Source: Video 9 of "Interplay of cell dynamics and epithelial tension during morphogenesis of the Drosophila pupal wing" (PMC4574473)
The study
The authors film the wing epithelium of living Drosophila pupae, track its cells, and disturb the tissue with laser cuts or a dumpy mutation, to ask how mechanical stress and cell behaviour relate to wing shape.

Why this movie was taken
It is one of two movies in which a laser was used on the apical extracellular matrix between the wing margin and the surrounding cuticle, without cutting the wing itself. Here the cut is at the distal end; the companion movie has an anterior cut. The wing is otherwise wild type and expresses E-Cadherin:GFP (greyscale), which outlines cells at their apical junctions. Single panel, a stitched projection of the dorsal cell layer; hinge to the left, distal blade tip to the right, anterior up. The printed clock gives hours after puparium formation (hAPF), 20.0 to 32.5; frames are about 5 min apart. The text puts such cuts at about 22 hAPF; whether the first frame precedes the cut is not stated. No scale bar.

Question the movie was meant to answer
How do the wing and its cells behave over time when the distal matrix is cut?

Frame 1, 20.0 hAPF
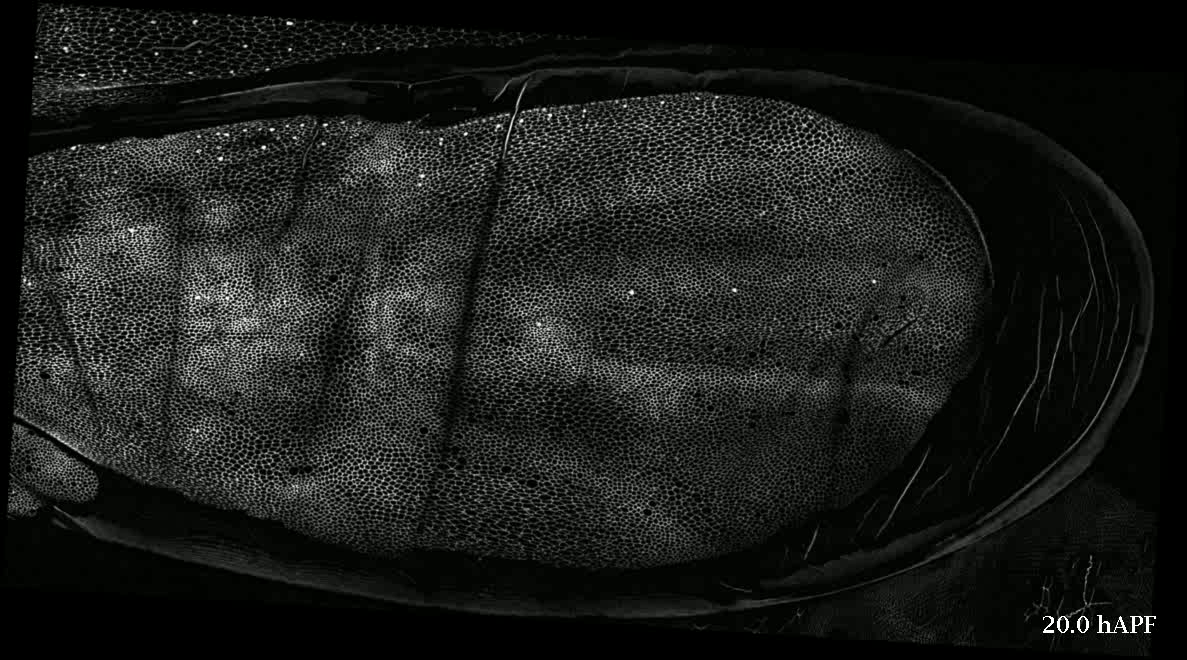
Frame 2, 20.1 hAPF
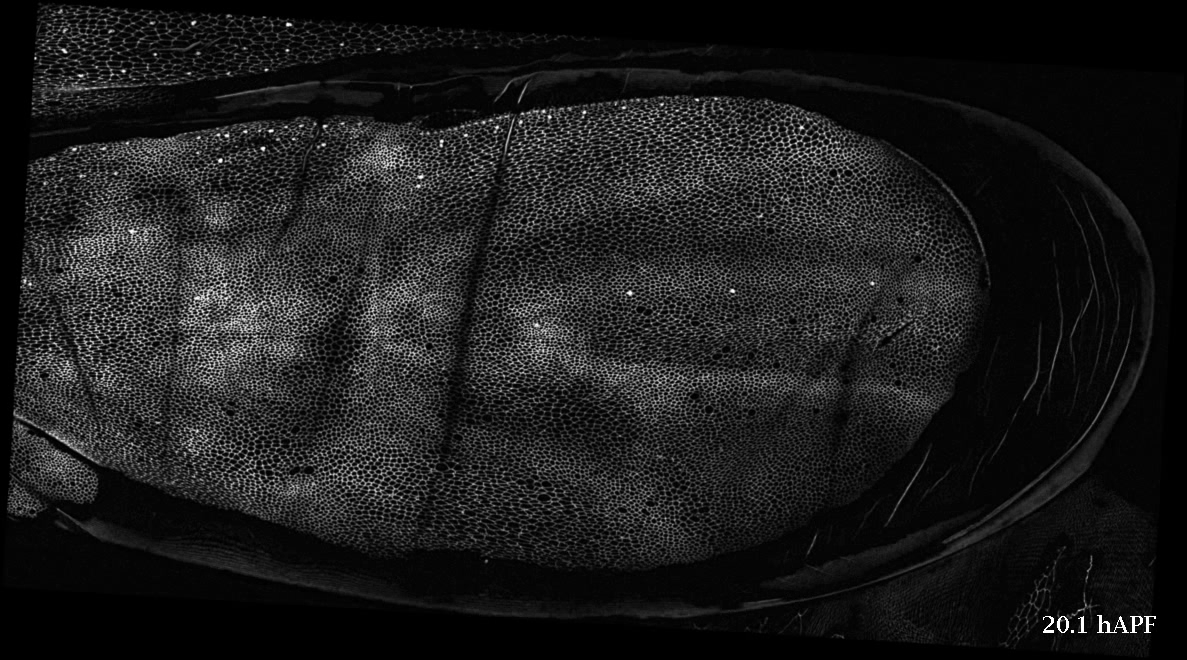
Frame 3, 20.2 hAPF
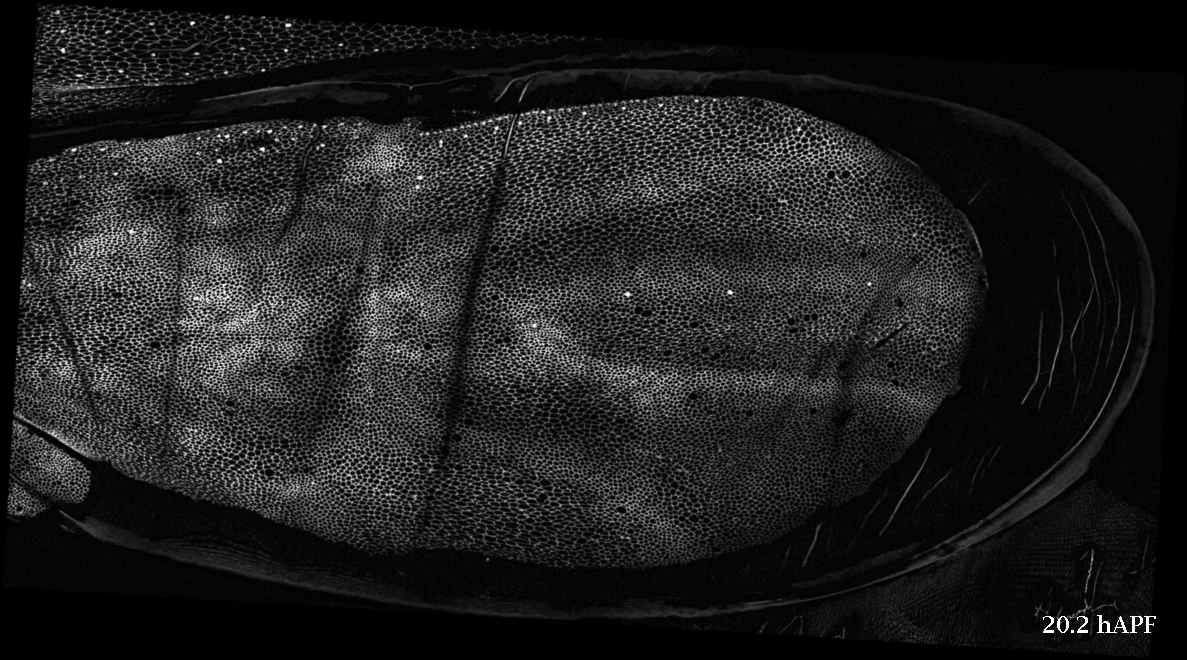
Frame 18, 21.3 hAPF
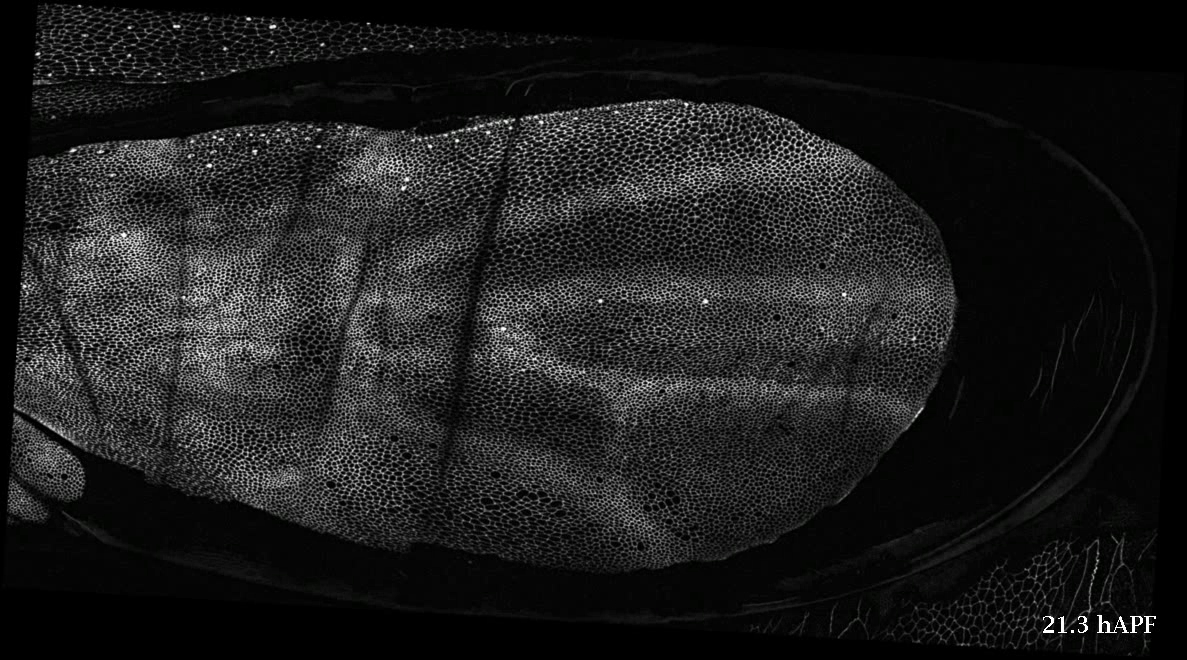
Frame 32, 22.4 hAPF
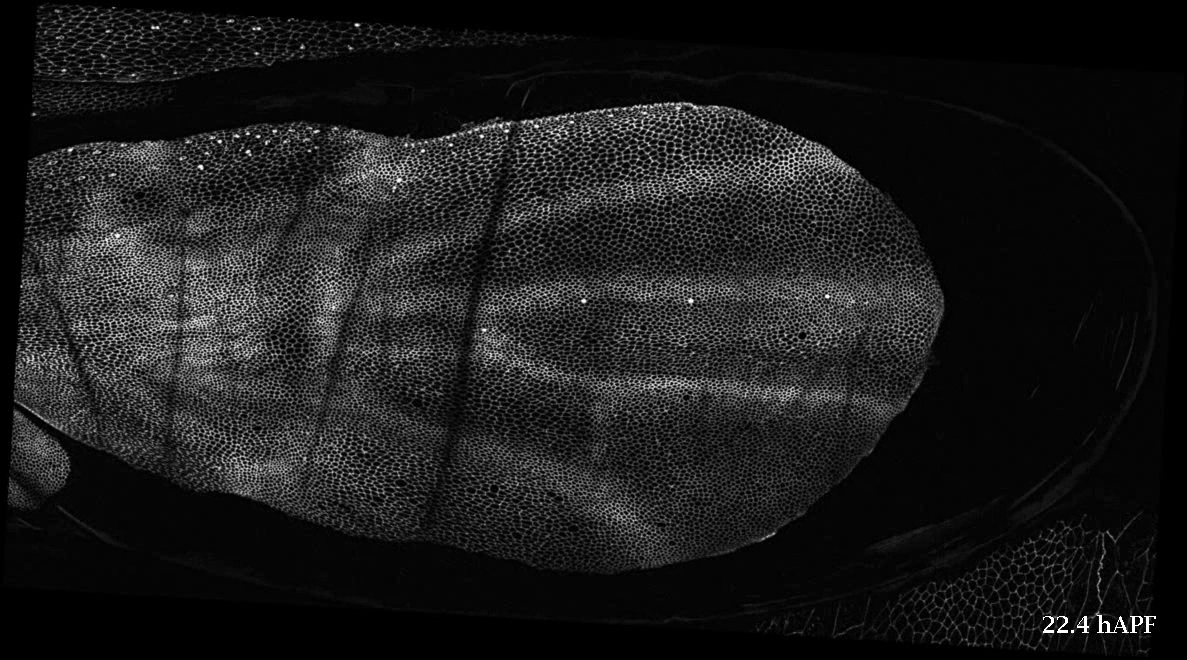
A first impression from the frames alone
The body-side hinge moves at a nearly steady pace while the blade's retreat decays. Frames: the bright anterior landmark near the body creeps proximally at a roughly constant rate throughout. The L3 sensilla and central hinge spot move fast early and then slow almost to a stop. A single contracting hinge pulling a passive blade would tend to give coupled time courses. Inference: two drivers may be superimposed. One would be early, decaying relaxation or contraction of the distal hinge and freed blade. The other would be slow, persistent traction from tissue nearer the body, which the late blade resists. Global drift of the body could mimic the second.

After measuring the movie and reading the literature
Body end of wing hinge keeps moving late
In one fly pupal wing cut free at its tip, part of the tissue beside the body kept creeping bodyward at a nearly unchanged pace while the blade's fast early retreat faded, so that late on the hinge lengthened slightly instead of shortening.

What is untested comes first: no one cut the hinge late, forces and depth were not measured, and the body-side boundary lies at the image edge. What follows is motion, not cause.

The pupal hinge contracts and pulls a blade anchored by matrix at its margin. With the distal matrix cut, the blade retreats. The first reader thought tissue beside the body crept steadily while that retreat faded.

In Video 9 this is partly right. All 205 blade tracks and all 75 distal-hinge tracks decay between 22 and 32 h. Beside the body, 31 of 72 tracks keep their pace, 14 speed up and 27 decay. One bright spot goes from 6.0 to only 4.1 px/h; another bright patch 56 px further out slows threefold; the sensilla fall from about 18-19 to 1-2. Cuticle folds shift only 1-8 px, distally, so the pupa is not drifting.

The consequence is a change in the hinge. Its proximal-distal gradient goes from -3.6 to +1.8 %/h, and the late lengthening remains when the image edge is dropped and in each third of the hinge. A hinge contracting against a fixed body end cannot give that. Either the body-side boundary moves or the sheet tilts; without depth, tilt stays open.

The other wings narrow the claim. Steady body-side tracks are few: 3 of 32 (anterior cut), 6 of 29 (uncut), 4 of 31 (dumpy). The body side decays less than the hinge band in the first two but not in dumpy. Late hinge lengthening is robust only in Video 9; it is +0.2 (not significant), +0.7 and -3.0 %/h in the others. With one wing per condition, an effect of the distal cut cannot be told from individual variation.

The source already holds much of this. Fig 10-supplement 2 shows hinge shear turning slightly positive late in all but dumpy. Video 12 shows the hinge box's body-side edge still moving after its blade-side edge settles, though it too starts faster and the box lengthens less than I measure. The model scheme draws zero velocity at the hinge's body end, and tissue crossing the field edge is corrected for. Figures 1, 8 and Fig 8-supplements 2 and 3 do not plot this velocity.

So two kinematic components are seen in one wing. Two drivers, and a blade resisting late traction, are inferred; the late hinge band is almost still while the blade moves faster, which speaks against simple dragging. It is a modest detail of known hinge mechanics. A wider field with depth, and a proximal cut after 28 h, would decide.

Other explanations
1. Tilt, folding or curvature of the proximal hinge seen in projection (about 25%). For: late change is along x only (dvy/dy 0.00 %/h, V9). Against: cells there remain in focus and the effect survives dropping the edge zone. Needs z data; untested.

2. One contracting hinge with spatially graded speed (about 15%). For: early speed rises with distance from the body; 27 of 72 body-side tracks decay; dumpy fits it, with a gradient still -3.0 %/h late and body side decaying like the hinge band. Against: 0 of 280 hinge/blade tracks but 31 of 72 body-side tracks are steady in V9, and the V9 gradient changes sign.

3. Late lengthening caused by the distal cut (about 35% for the sign reversal, not for the boundary motion itself; overlaps the main explanation). For: robust only in V9. Against: paper's hinge shear also turns slightly positive late in WT and anterior cut. Cannot be decided at n = 1.

4. Rigid drift (under 3%): folds moved only 1-8 px, opposite in direction.

5. Tracking bias (under 5%): correlation about 0.8, forward-backward closure, visual check.

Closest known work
PMC4574473 (source, opened): nearest. Same wing; plots hinge shear decline with a late sign change and moves the hinge box. Left as new: velocity by position, the count of steady versus decaying tracks, and that the body-side tissue in frame is not still.

PMC10843330 (opened by keyword, figure not seen): its caption reports cumulative PD shear in the hinge and four blade subregions, wild type n=4 and core PCP mutants. Uncut wings, shear not position.

PMC7617321 (opened by keyword): hinge contraction opposing Ft-Ds from 16-18 h; nothing on late body-side motion in passages read.

PMC11806038 and PMC6035286 (abstracts only). Aigouy 2010 and Ray 2015 did not appear in searches and were not read, so novelty against them is unknown.

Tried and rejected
One decay constant everywhere: rejected for V9. Rigid drift: rejected. Uniform steady velocity across the body-side zone: rejected, 31 of 72. A steady pace common to all wings: rejected, 3/32, 6/29, 4/31; my earlier statement that 3 of 3 wings repeat it was too broad. General late lengthening: not supported beyond V9. Late lengthening as an image-edge artefact: tested and not supported. A first combined tracking of V8 and V5 returned nothing and was rerun. Dumpy tracking is coarser (correlation 0.72).

